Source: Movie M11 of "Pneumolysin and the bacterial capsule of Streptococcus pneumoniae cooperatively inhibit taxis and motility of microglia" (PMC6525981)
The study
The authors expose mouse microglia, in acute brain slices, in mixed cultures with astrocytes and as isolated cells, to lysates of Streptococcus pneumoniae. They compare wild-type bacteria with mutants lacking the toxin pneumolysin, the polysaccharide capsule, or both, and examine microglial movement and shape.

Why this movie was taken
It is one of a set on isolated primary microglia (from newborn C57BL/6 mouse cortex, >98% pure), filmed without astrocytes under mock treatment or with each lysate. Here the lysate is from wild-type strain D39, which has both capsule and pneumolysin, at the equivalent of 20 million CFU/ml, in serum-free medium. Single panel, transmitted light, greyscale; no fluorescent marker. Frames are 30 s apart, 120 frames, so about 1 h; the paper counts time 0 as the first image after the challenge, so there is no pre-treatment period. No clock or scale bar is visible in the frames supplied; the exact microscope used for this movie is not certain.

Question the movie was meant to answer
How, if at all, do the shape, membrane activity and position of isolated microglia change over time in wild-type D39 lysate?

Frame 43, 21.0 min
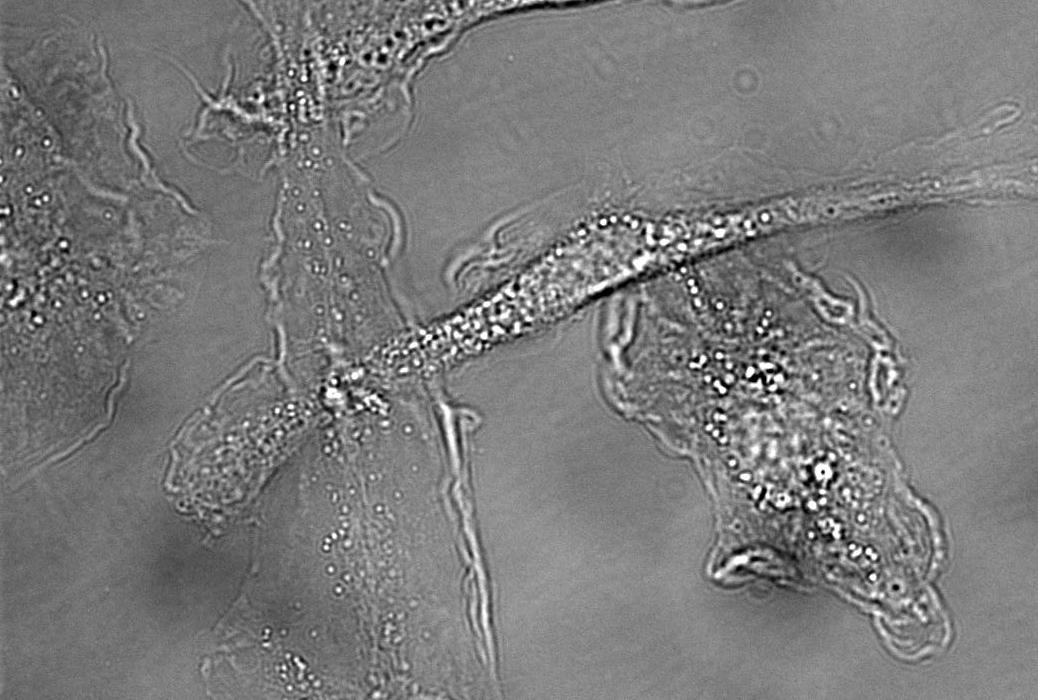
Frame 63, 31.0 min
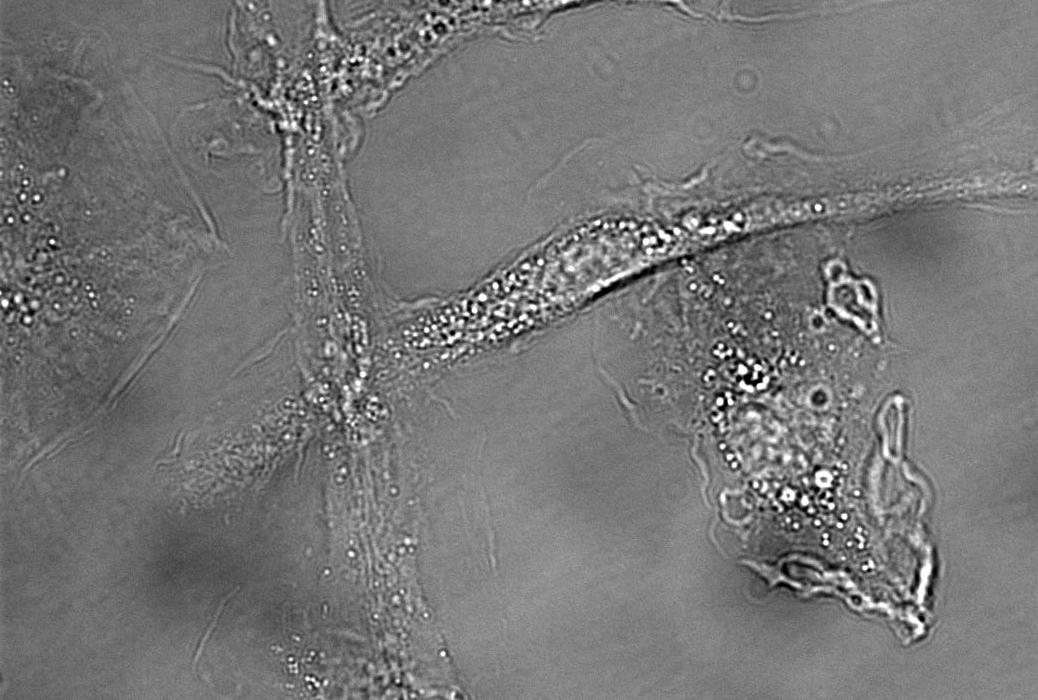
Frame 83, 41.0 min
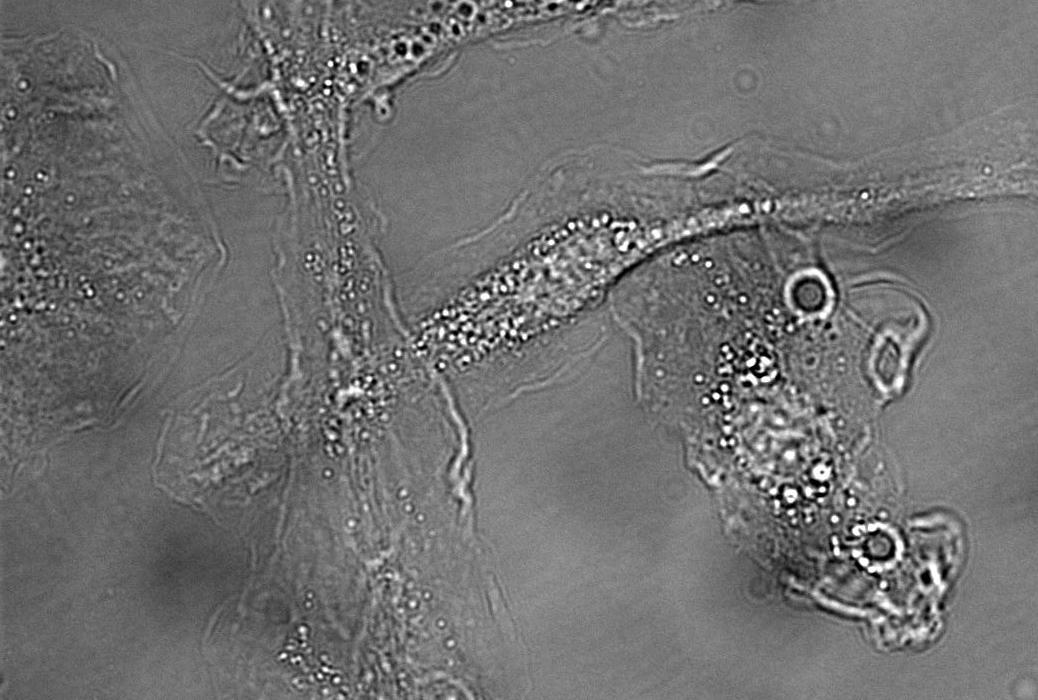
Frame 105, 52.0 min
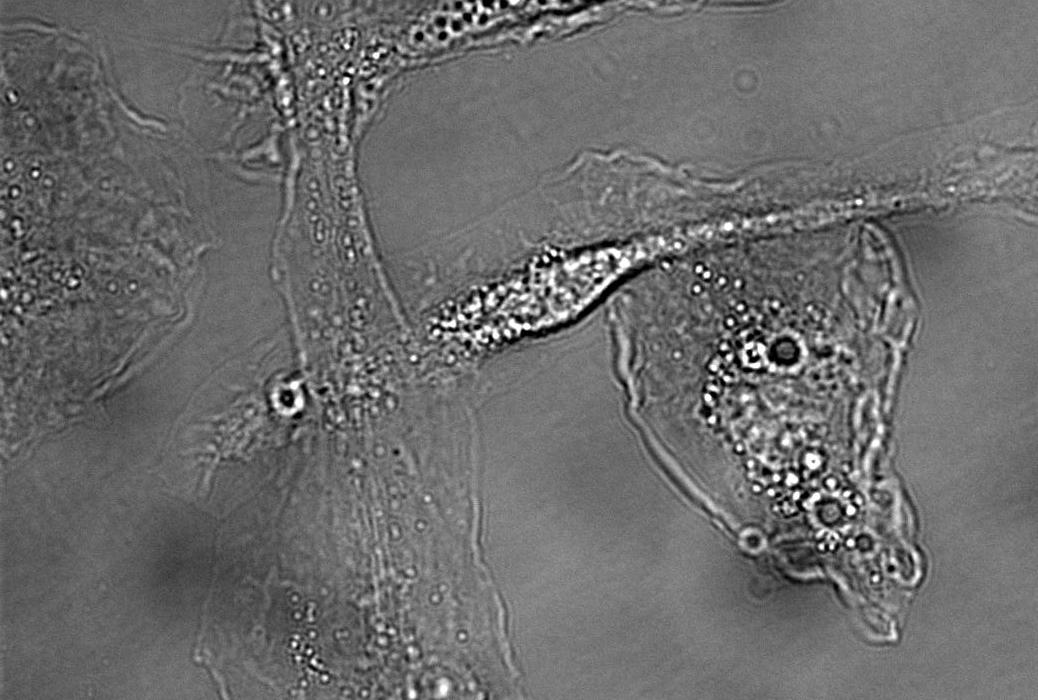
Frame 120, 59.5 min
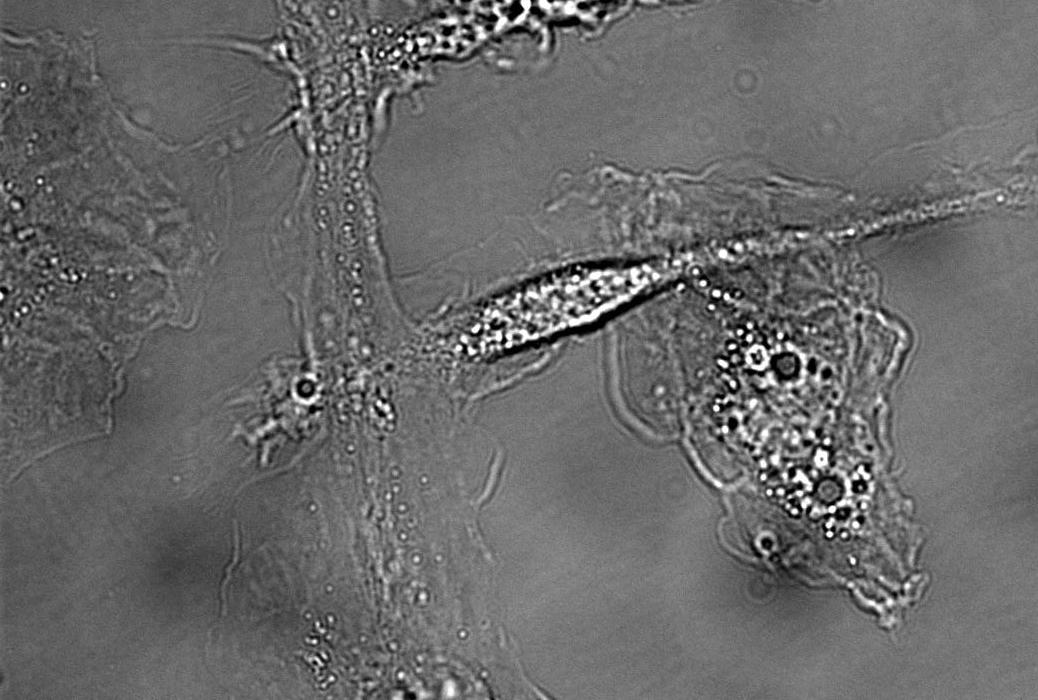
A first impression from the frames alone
A loop judged to have failed may have resolved into several small dark vesicles. Seen: the large ringed loop on the outer flank is clear at 45.5-47.5 min and breaks into a faint patch by 49 min. Small dark bodies stand in that area at 51-52 min and one or two lie beside the large vacuole at 54-57.5 min. A similar cluster of tiny dark bodies lies near the old ruffle knot at 35.5-41 min. Known: the first small rings also darkened while shrinking (22-31 min), and macropinosomes can fragment or tubulate. Inference: some 'failed' cups may seal as several small macropinosomes rather than reopen, so the success rate implied by the notes could be too low. Shedding from the large vacuole is an alternative.

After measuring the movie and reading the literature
Fading membrane loop may leave two small vesicles
In one microglial cell, a ring of membrane faded as if it had failed to swallow fluid, but about two and a half minutes later two small dark vesicles appeared where it had been and moved inward, so one apparently failed gulp may have taken in a little fluid.

The spread amoeboid microglial cell in this field repeatedly raises loops of ruffled membrane. Some round up into a dark vacuole; others seem to vanish. Did the one that vanished near 48 min really fail? Sealing and fluid uptake cannot be tested without a marker and faster frames, so what follows concerns place, timing and movement in one event.

The loop is a bright ring 35-45 px across at the outer flank until 48 min. The lamella then spreads past it. A ring fit cannot tell it from nearby cytoplasm from 48.5 min, which counts against continuity, although by eye a faint arc stays until 50.5 min. At 51.0 min two compact dark bodies stand in the old footprint, where the three frames before held only specks. Dark patches of similar area lay near the ring at 47.5-49 min; I read them as its inner edge but cannot prove it. Followed by hand, the bodies move inward, round up by 54 min and stop beside the large vacuole, as ring vesicles in this cell darkened at 22-31 min. Automatic linking recovered only the later parts.

Shedding from the vacuole fits poorly: the bodies appear 36 and 53 px outside its edge and move toward it while its radius holds at 15-16 px. It had shrunk just before, so a hidden tubule is not excluded. Growth of a dot already at the rim at 49.5 min is the stronger rival.

The original account needs correcting. The smaller dots below the loop preceded its fading, and the 35.5-41 min cluster includes older ring vesicles. Of five fading loops or knots in this cell, one clearly ends in new vesicles, one clearly does not, and three are ambiguous or mixed. In the double-mutant movie one closed ruffle crumples and about four small vesicles follow, while another is ambiguous. In mock, the one loop viewed reopens. These numbers allow no treatment comparison and no estimate of frequency.

The source paper describes only ruffles, shrinkage and displacement here, although Fig. 5e shows the structures. Elsewhere the behaviour is known: in macrophages one ruffle area often yields several macropinosomes, and lobed Dictyostelium cups release several at once while others fail. What remains is a possible microglial case and a caution: in transmitted light, a faded loop is not by itself proof of failed uptake.

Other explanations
1. Pre-existing vesicles that grew or came into focus (about 20-25%). For: a dark dot at the loop's rim from f100, small dots nearby from f92, dark patches at f96-99; contrast of the vacuole dips at f97-98. Against: vacuole contrast is steady (149-165) across f102-106, so no focus jump explains the appearance; footprint holds only specks at f100-102.
2. Shed from the large vacuole (about 10%). For: it deforms and shrinks 18 to 15 px at f96-100, enough volume for both. Against: bodies appear 36-53 px outside its edge and move toward it; it does not shrink while they appear or grow. A thin unseen tubule is not excluded.
3. New small cups closing at the same place after the loop truly failed (about 10%). For: ruffling continues from f101. Against: visible new ruffles lie 30-50 px farther out.
4. That all the small dark bodies come from this loop: rejected for the lower dots, which precede its fading.

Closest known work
PMC8355319 (passages opened), nearest: lattice light-sheet in macrophages; 'Frequently, a single ruffle area produced multiple macropinosomes', and with PI3K blocked ruffles appear to close then fail. Same: one ruffle, several vesicles. Differs: macrophages, membrane probe.
PMC7614961 (passages opened): Dictyostelium lobed cups release several macropinosomes almost simultaneously; basal closures release small ones; cups may fade or abort. Nearest mechanism. Differs: amoeba, PIP3/actin markers.
PMC8203412 (passages opened): RAW264 premacropinosomes that become Rab10 tubules moving inward instead of macropinosomes. Differs: tubules, optogenetic Rac1.
PMC9630563 (passages opened): review of shrinkage and fragmentation after sealing.
PMC9203271 (opening of abstract only): ion-driven macropinosome shrinkage.
Left as new: only the cell type (no microglial example in six searches) and the delay of about 2.5 min between loss of ring contrast and appearance of the vesicles, from one event.

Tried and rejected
Ring fit to show the loop persisting to 50.5 min: from f98 no better than control spots, so persistence rests on the eye. Automatic linking missed the early parts of both tracks. Dark-area measure is not specific while the ring is present, f96-99. Whole-frame correlation for drift was unreliable because the cells move; positions were referred to the vacuole. Lower dots and part of the 35-41 min cluster rejected as products of a failed loop. M10 loop not scorable. The Fig. 5 bar was not used for sizes. Not run: blind scoring of every loop in all movies.

